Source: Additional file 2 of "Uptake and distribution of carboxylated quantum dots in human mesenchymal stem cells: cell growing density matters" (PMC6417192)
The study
The authors add non-targeted, carboxyl-coated CdSe/ZnS quantum dots (emission peak 625 nm, 8 nM) to cultured human bone marrow mesenchymal stem cells and study uptake, viability and where the dots are found, inside and outside the cells, at different incubation times and seeding densities (5,000 or 20,000 cells/cm²).

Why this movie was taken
It accompanies the description of quantum dot localization in more confluent cultures (seeded at 20,000 cells/cm²; the density for this file is not stated separately). Living, unfixed cells are imaged on a confocal laser scanning microscope. Three panels: left ("All"), overlay; middle (605/75 filter), quantum dot photoluminescence in red-orange; right ("Trans"), transmitted light showing the cells. No other dye is mentioned. Two outlined regions, 1 and 2, in the middle panel were marked by the authors. Incubation time, frame interval and scale are not given; whether frames step through time, focus or both is not stated.

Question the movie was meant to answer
Where are the quantum dots relative to the living cells, and does their pattern follow the cells' outlines and orientation?

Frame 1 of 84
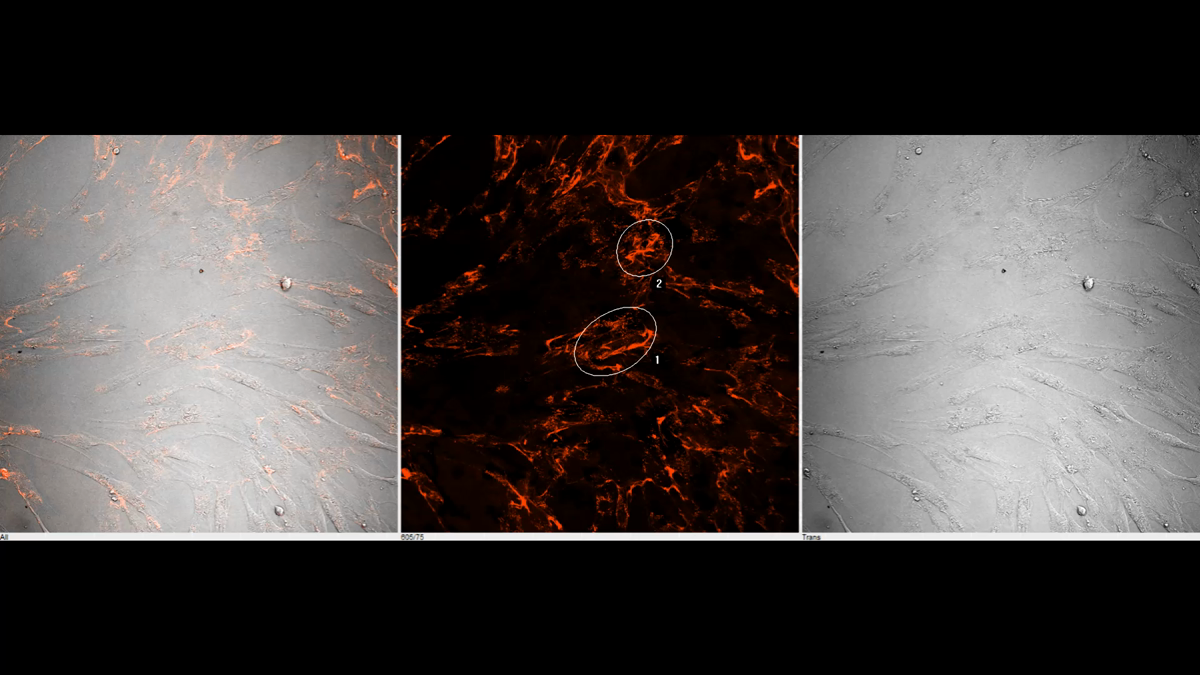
Mesenchymal stem cells from bone marrow grow as flat, spindle-shaped cells that grip the dish, align with their neighbours as they crowd, and secrete a fibrous matrix of fibronectin and collagen around themselves. In other work, such cells take up carboxylated quantum dots by endocytosis, with serum proteins probably coating the particles first, and the dots collect in vesicles that tend to gather near the nucleus. The dots have no targeting group, so they could also stick to the cell surface or to secreted matrix. The movie tests which of these places holds them, and whether they follow the cells' shape.

The culture looks healthy: most cells are spread and elongated, with granular bodies and long thin processes, and neighbours run roughly parallel in places. A few compact, refractile bodies are probably rounded cells or debris. The dots are already bound throughout the culture, but unevenly. Much of their signal forms elongated, branching strands, clearest in region 1 and more tangled in region 2, with finer grains elsewhere. Many strands run along nearby cells, yet vesicles alone would be expected to look more punctate. Dots on matrix fibres or along cell edges would explain the strands better, though one optical plane cannot separate inside from outside.

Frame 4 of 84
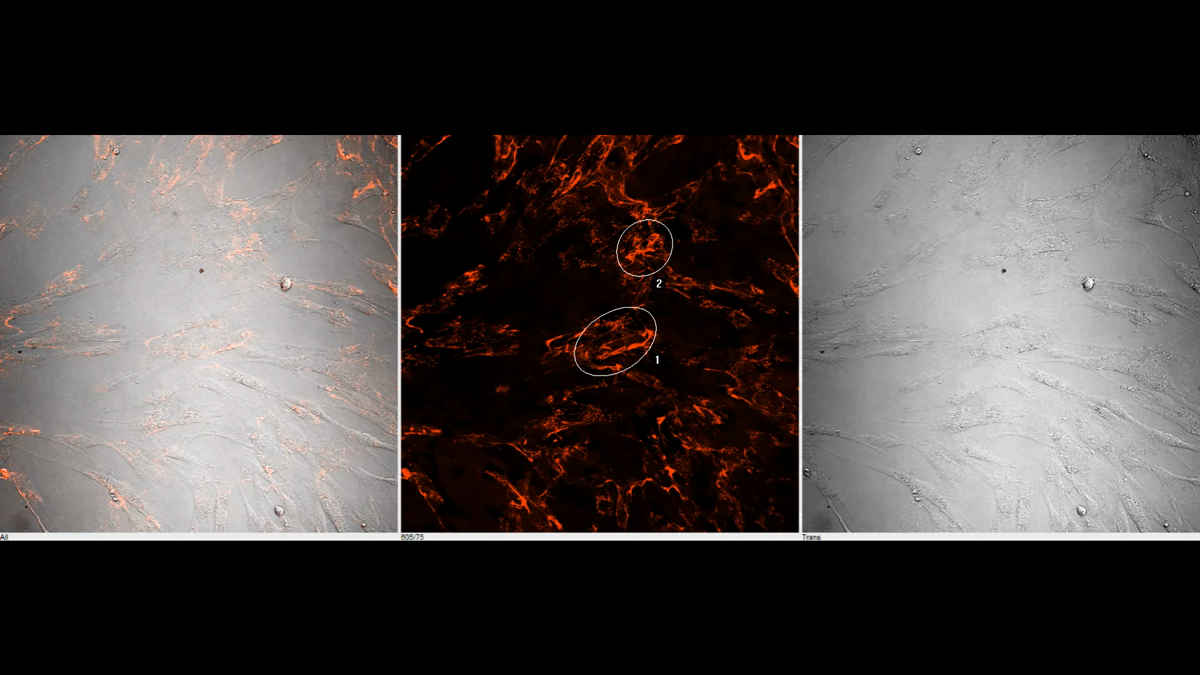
The cells hold their positions, outlines and alignment, and the quantum dot pattern stays put with them: the strands in region 1 and the tangle in region 2 keep the same branches and brightness. The only hint of activity is inside the cell bodies, where the fine granular texture of several spread cells is slightly rearranged, while the compact refractile body and the dark speck beside them stay equally sharp. That would fit organelles and vesicles being jostled or carried along microtubules in living cells, although a small focus change could contribute.

If the granules are moving, the stillness of the strands weakly favours dots held on something anchored, such as matrix fibres or adherent cell edges, over dots in freely moving vesicles. The interval is short and its duration unknown, so slow-moving or tethered perinuclear vesicles remain possible, and the dots' location inside or outside the cells is still unresolved.

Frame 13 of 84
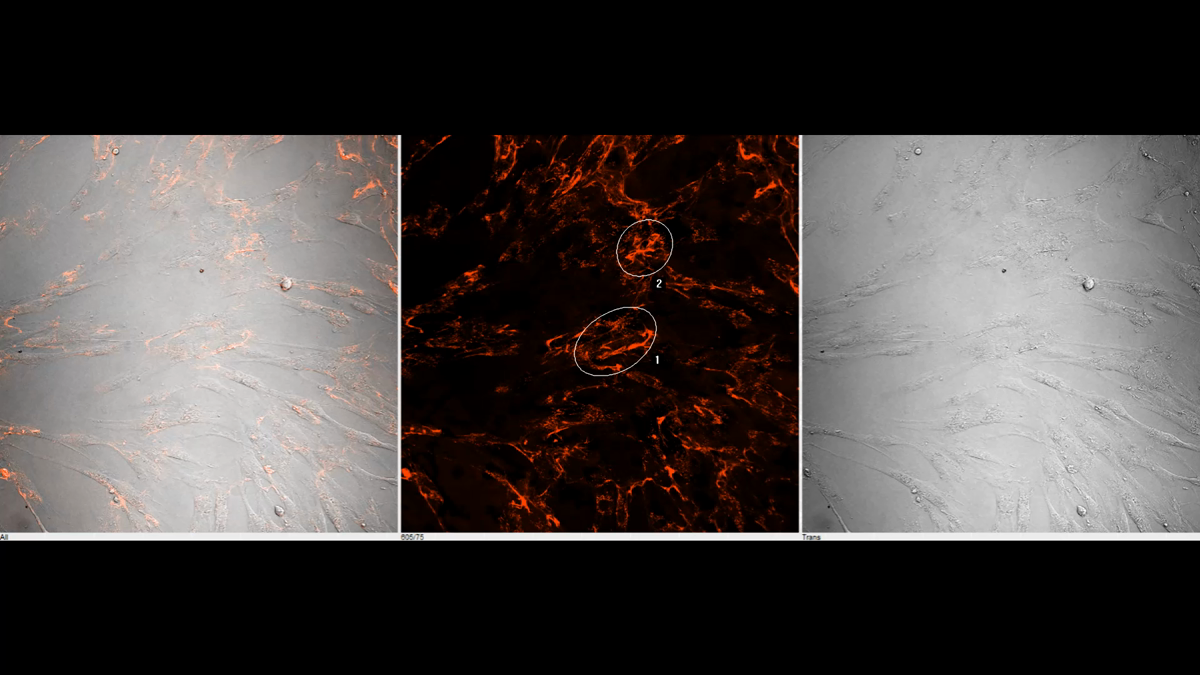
The cells do not visibly move or change shape, and the quantum dots stay bound where they were: the strands in region 1 and the tangle in region 2 keep their branches and remain alongside the same cells. What changes is how clearly the cells show in transmitted light. Granular bodies and thin edges fade in many cells together, including the spread cells left of region 2, without retracting, rounding or detaching. Living cells would hardly lose their granules in unison, so this is probably a small focus shift, perhaps with some video compression.

That weakens my earlier suggestion of organelle traffic: the rearranged granules may also have been a focus effect, so the strands' stillness no longer argues for anchored dots. The elongated, branching shape is still the better clue, fitting matrix fibres or cell edges more easily than scattered vesicles. If the focus is indeed moving, larger steps could show whether the strands lie above, below or within the cells.

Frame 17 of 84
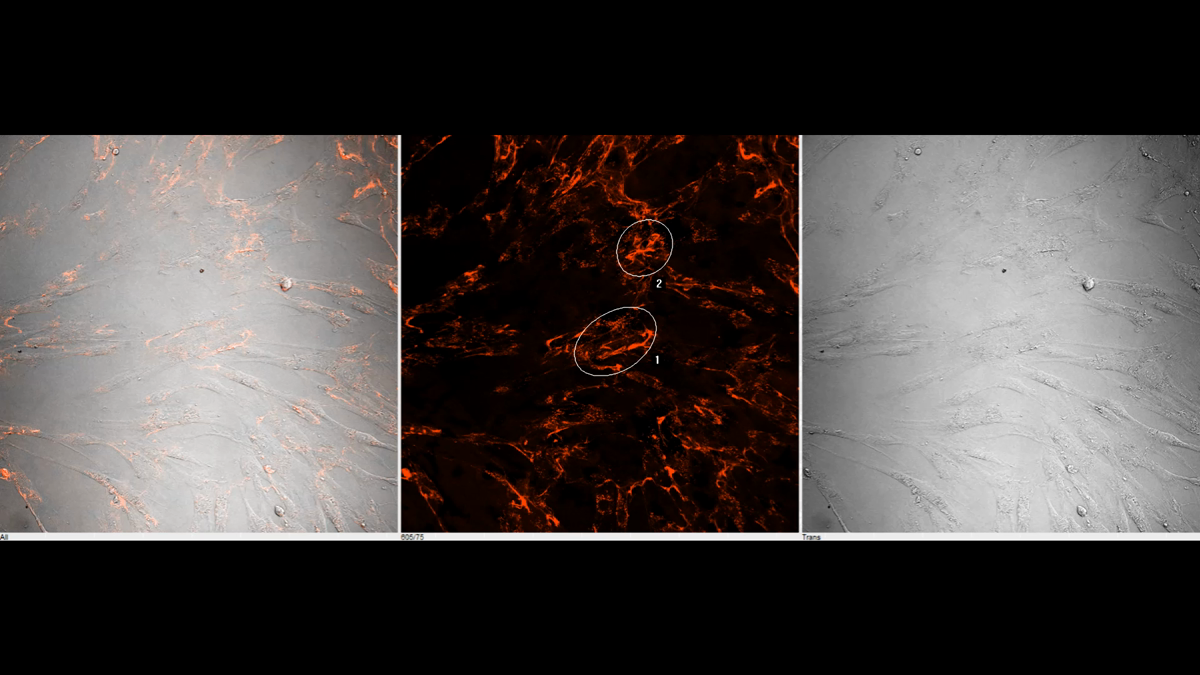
The mesenchymal stem cells stay attached, spread and aligned, and the quantum dots remain on the same strands: region 1 keeps its long parallel strands and region 2 its tangle, with no visible gain, loss or redistribution. The cell interiors do change, in one abrupt step at the end of the interval. The granular texture shifts or softens in several spread cells left of region 2, while their outlines and the dark specks beside them stay almost unchanged. Organelles moving between two separate scans could do this, as could a small focus step, since the cells are thin and their granules lie at different heights.

The step leaves my frame 13 preference for focus less secure, because organelle traffic is again just as possible. In either case, the large dot-bearing strands are stable over this interval. That suits dots held on matrix or adherent cell edges, but slow or tethered vesicles could look the same.

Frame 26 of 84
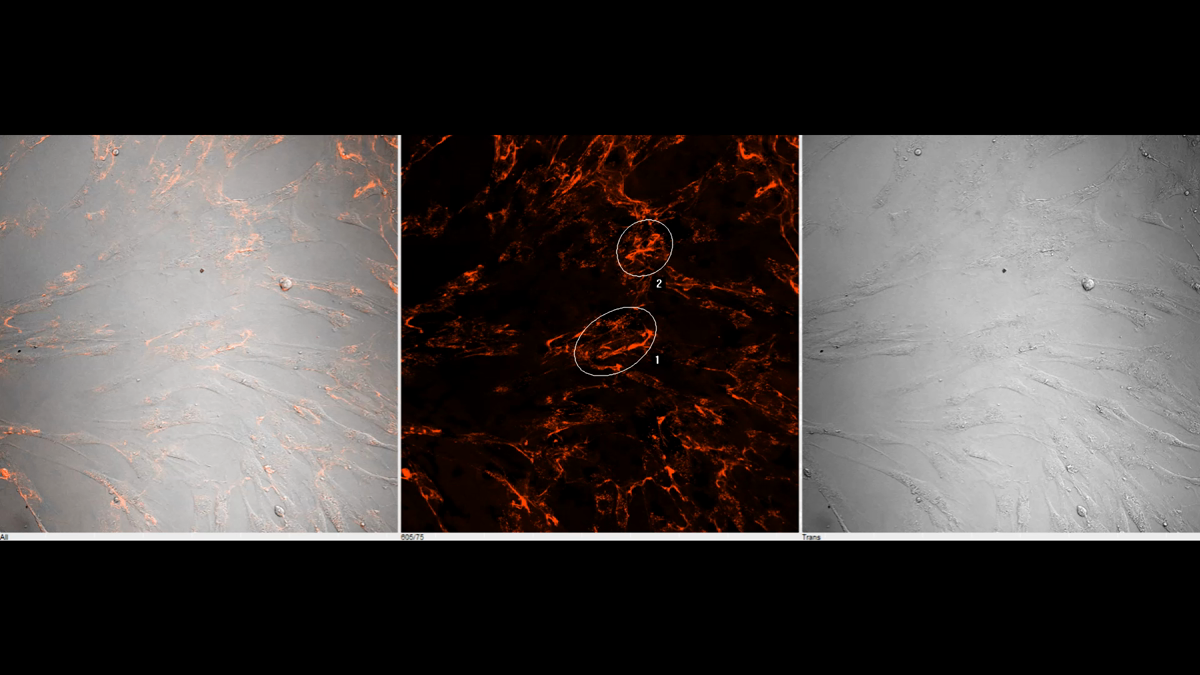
Most mesenchymal stem cells stay spread, attached and aligned, and the strands in regions 1 and 2 keep their branches, but the culture is not motionless. Far to the left of region 2, a granular spindle cell is creeping, and a pair of dot clumps joined by a short process beside it shifts by about 0.6% of the field width between two new scans. The dots go with the cell material beneath them, so this pool is carried, inside the cell or on its surface. The steadier strands are probably fixed to cells or matrix that are not moving.

The compact refractile body on the tapered end of a cell near region 2 loses some of its thick dark rim and its top grows rounder, in small steps that continue a trend present since the first frames. It could be a rounded cell starting to flatten, or sinking out of focus. Granules and thin edges also soften in many cells at the last scan without any retraction, which suggests a small focus change, so the body's own change is not yet secure. Organelle movement may contribute to the altered granule texture. Whether the dots are inside or outside the cells remains open.

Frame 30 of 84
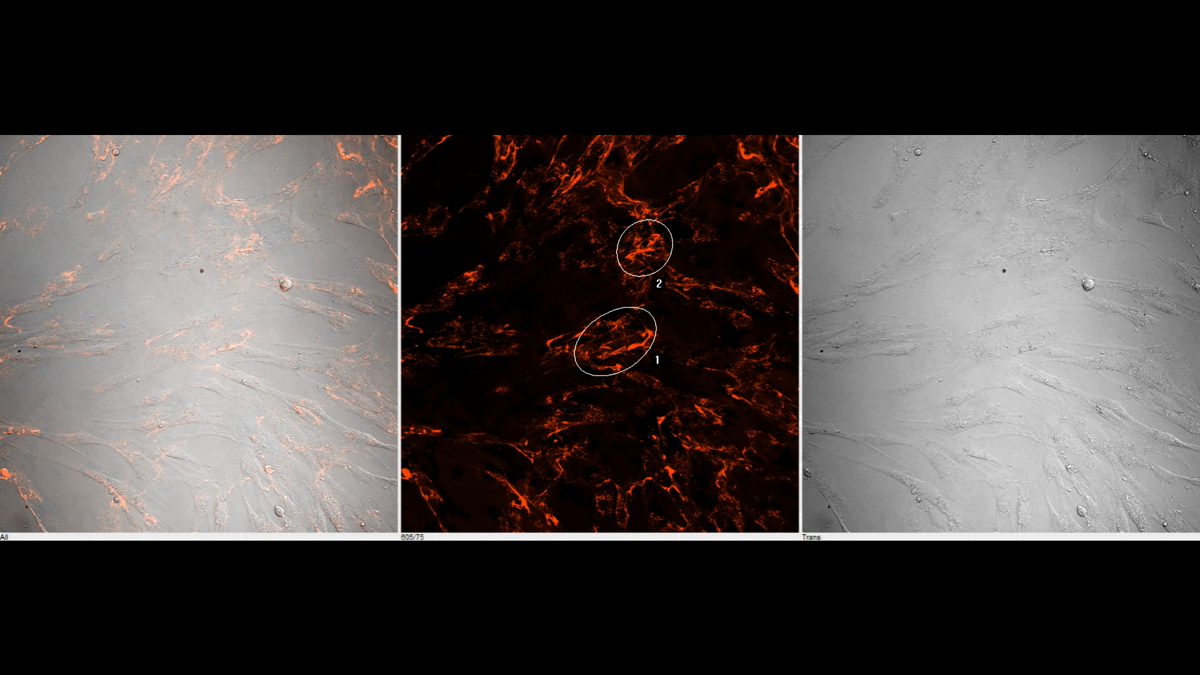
The cells and quantum dots show no change here, and that says nothing about their activity: the view repeats the scan already shown at frame 26, so the slight wavering of granules is a display effect and not organelle movement.

The held view does show that the dots take two forms. Beyond region 2, long continuous strands run along elongated cells, close to a separate triangular patch of fine grains. A dot-bearing loop among the strands lies on the rim of the compact refractile body itself. Dots wrapped around that body suggest attachment to its surface or to matrix around it, although vesicles crowded beneath its membrane would look similar. The grainy patch fits endocytic vesicles in a thin cell better than the strands do. Both pools may therefore coexist, but with no nuclear or membrane marker this remains a guess.

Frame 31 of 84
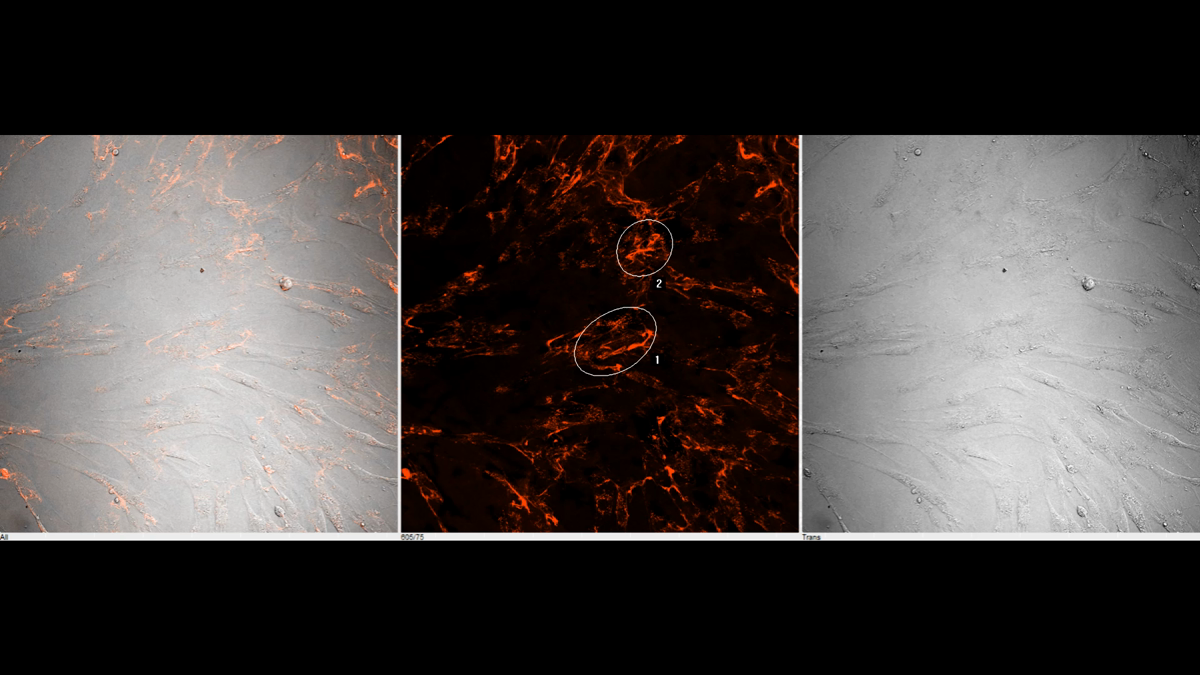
The mesenchymal stem cells stay spread, attached and aligned in this new scan, and the quantum dots keep to the same strands and grainy clusters apart from very small shifts. Granules and several long curved edges of the flat cells become clearer together without moving, and the transmitted-light background changes at the same moment. That points to focus or illumination rather than cell activity.

The compact refractile body near region 2 looks slightly more contrasted too, but it does not return to its earlier form: its top stays rounded and its dark rim stays as reduced as at frame 26. Granule clarity can therefore come back while the body does not, which favours a slow real change in the body, perhaps a rounded cell flattening, over focus alone. The dot pattern barely changes with the step, so it still cannot tell whether the strands lie within the cells or on surfaces and matrix.

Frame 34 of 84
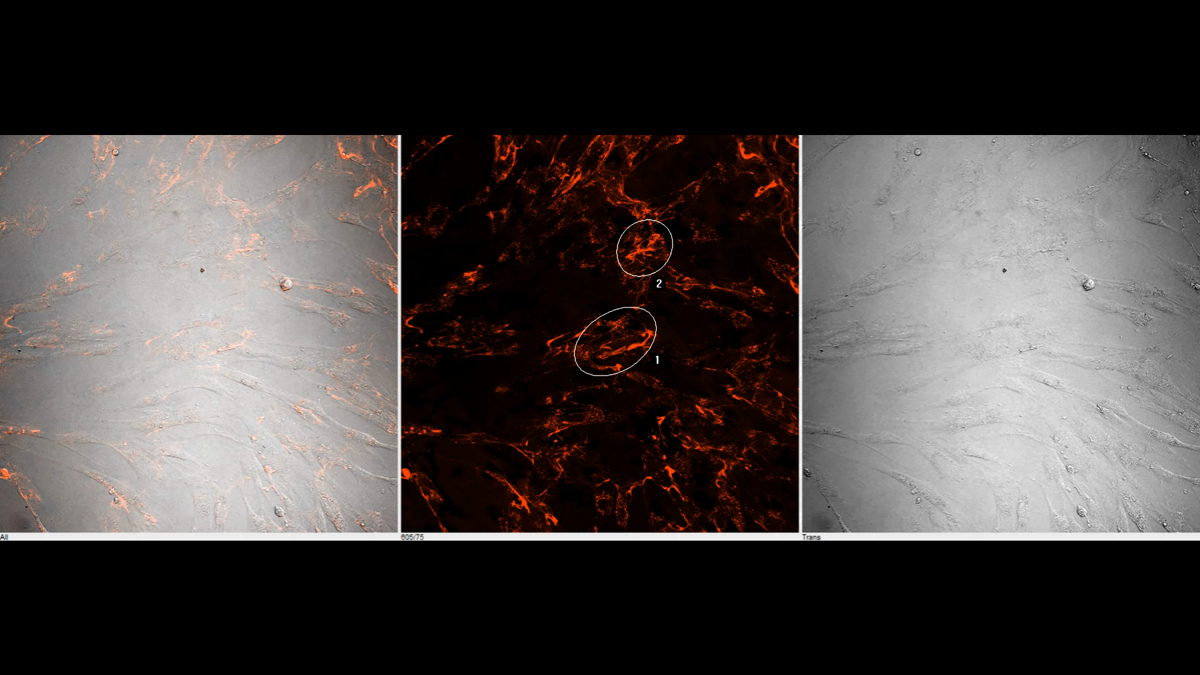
The mesenchymal stem cells stay attached, spread and aligned, and the quantum dots show no visible uptake, release or redistribution. By the end of the interval, short sharp lines in the flat cell near region 2 give way to softer, grainier texture, while the compact body keeps its angular outline. Another small focus step could do this, and organelle movement could add to it.

The steady view does tie the dots to particular cells. In the overlay, the strands in regions 1 and 2 lie over faint, granular parts of spread cells, and those in region 1 run roughly along the ridges there. This supports a pattern that follows cell orientation. Cells and the matrix they pull on usually share an alignment, so the match suits dots on cell edges, on fibres touching the cells, or in vesicles lined up inside them, and cannot choose between them.

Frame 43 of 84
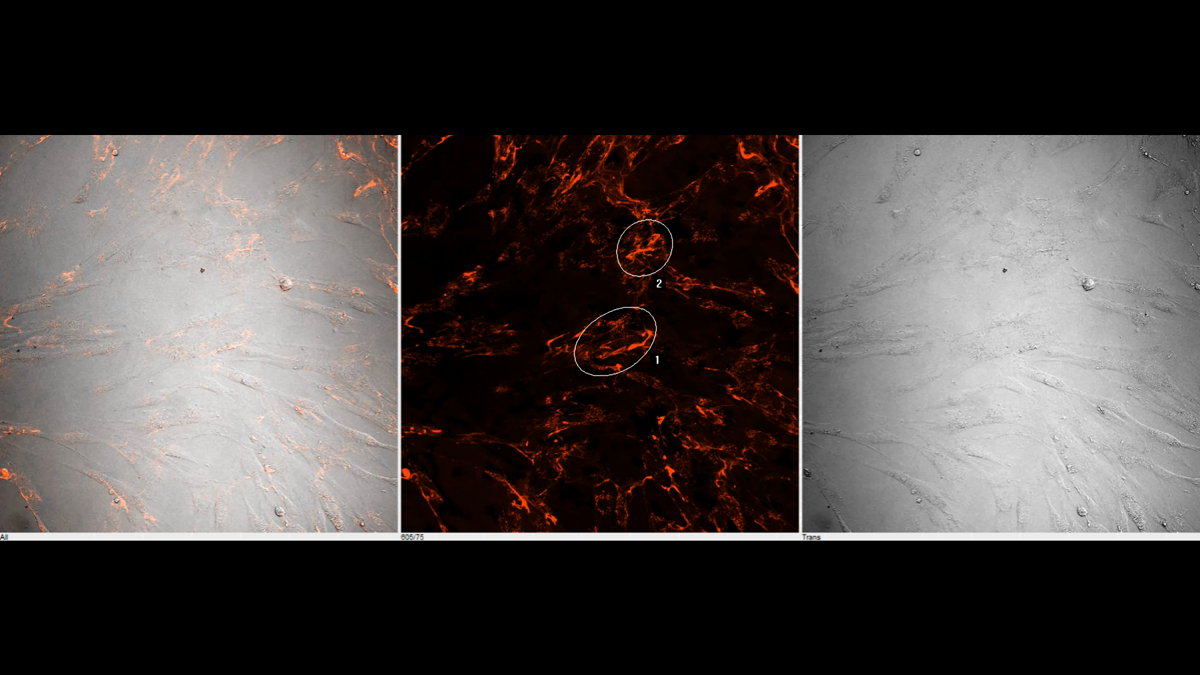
The mesenchymal stem cells stay attached and aligned, but some keep creeping and carry quantum dots with them. The dot clumps beside the spindle cell far to the left of region 2 move on by about 0.4% of the field width. That cell's granular body draws away from its rear, and the thin dot-bearing strand behind it is longer than at the start. This resembles a crawling cell's tail being stretched while its tip still grips the dish. The strands in regions 1 and 2 hold nearly still, though their fainter parts are dimming slightly.

The fine grains are less stable than the strands. Grainy patches keep their place as groups, but the arrangement within them changes more from scan to scan than the thick strands do. That fits grains in vesicles that are jostled or transported inside cells, and strands held on cell edges or matrix. The evidence is modest, because the grains are faint and small and no single one can be followed. Granules around region 2 also soften at the end, probably with a small focus change.

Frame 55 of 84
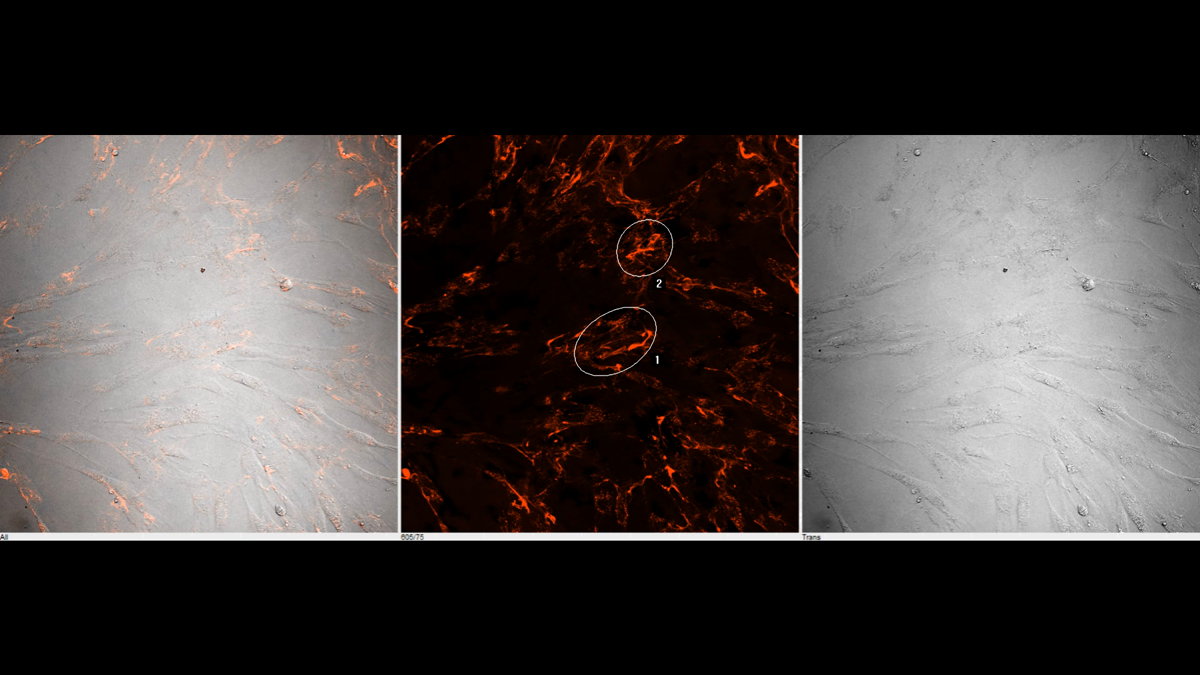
Most mesenchymal stem cells stay attached and aligned, while the quantum dot pattern slowly deforms with the cells. The clumps beside the spindle cell far to the left of region 2 shift again by about 0.3% of the field width, and a strand network among the crowded cells below and to the right of region 1 keeps sliding one way. Other patches shift in different directions, so the stage is not simply drifting. Faint and moderate signal on the original strands also falls by roughly a tenth, through bleaching, slight defocus or dots moving away. No new uptake is evident.

The view sharpens the link between dots and cell shape. In the lower left, dots trace a long, curved cell edge, form a beaded row along a narrow process and fill the tapered part of another cell, while the open spaces between cells hold almost none. That argues against dots simply coating the dish: they need cells, or matrix laid down close to them, to be retained. The beaded row could be vesicles lined up in a thin process or clumps stuck along its surface. Which side of the membrane they occupy remains unresolved.

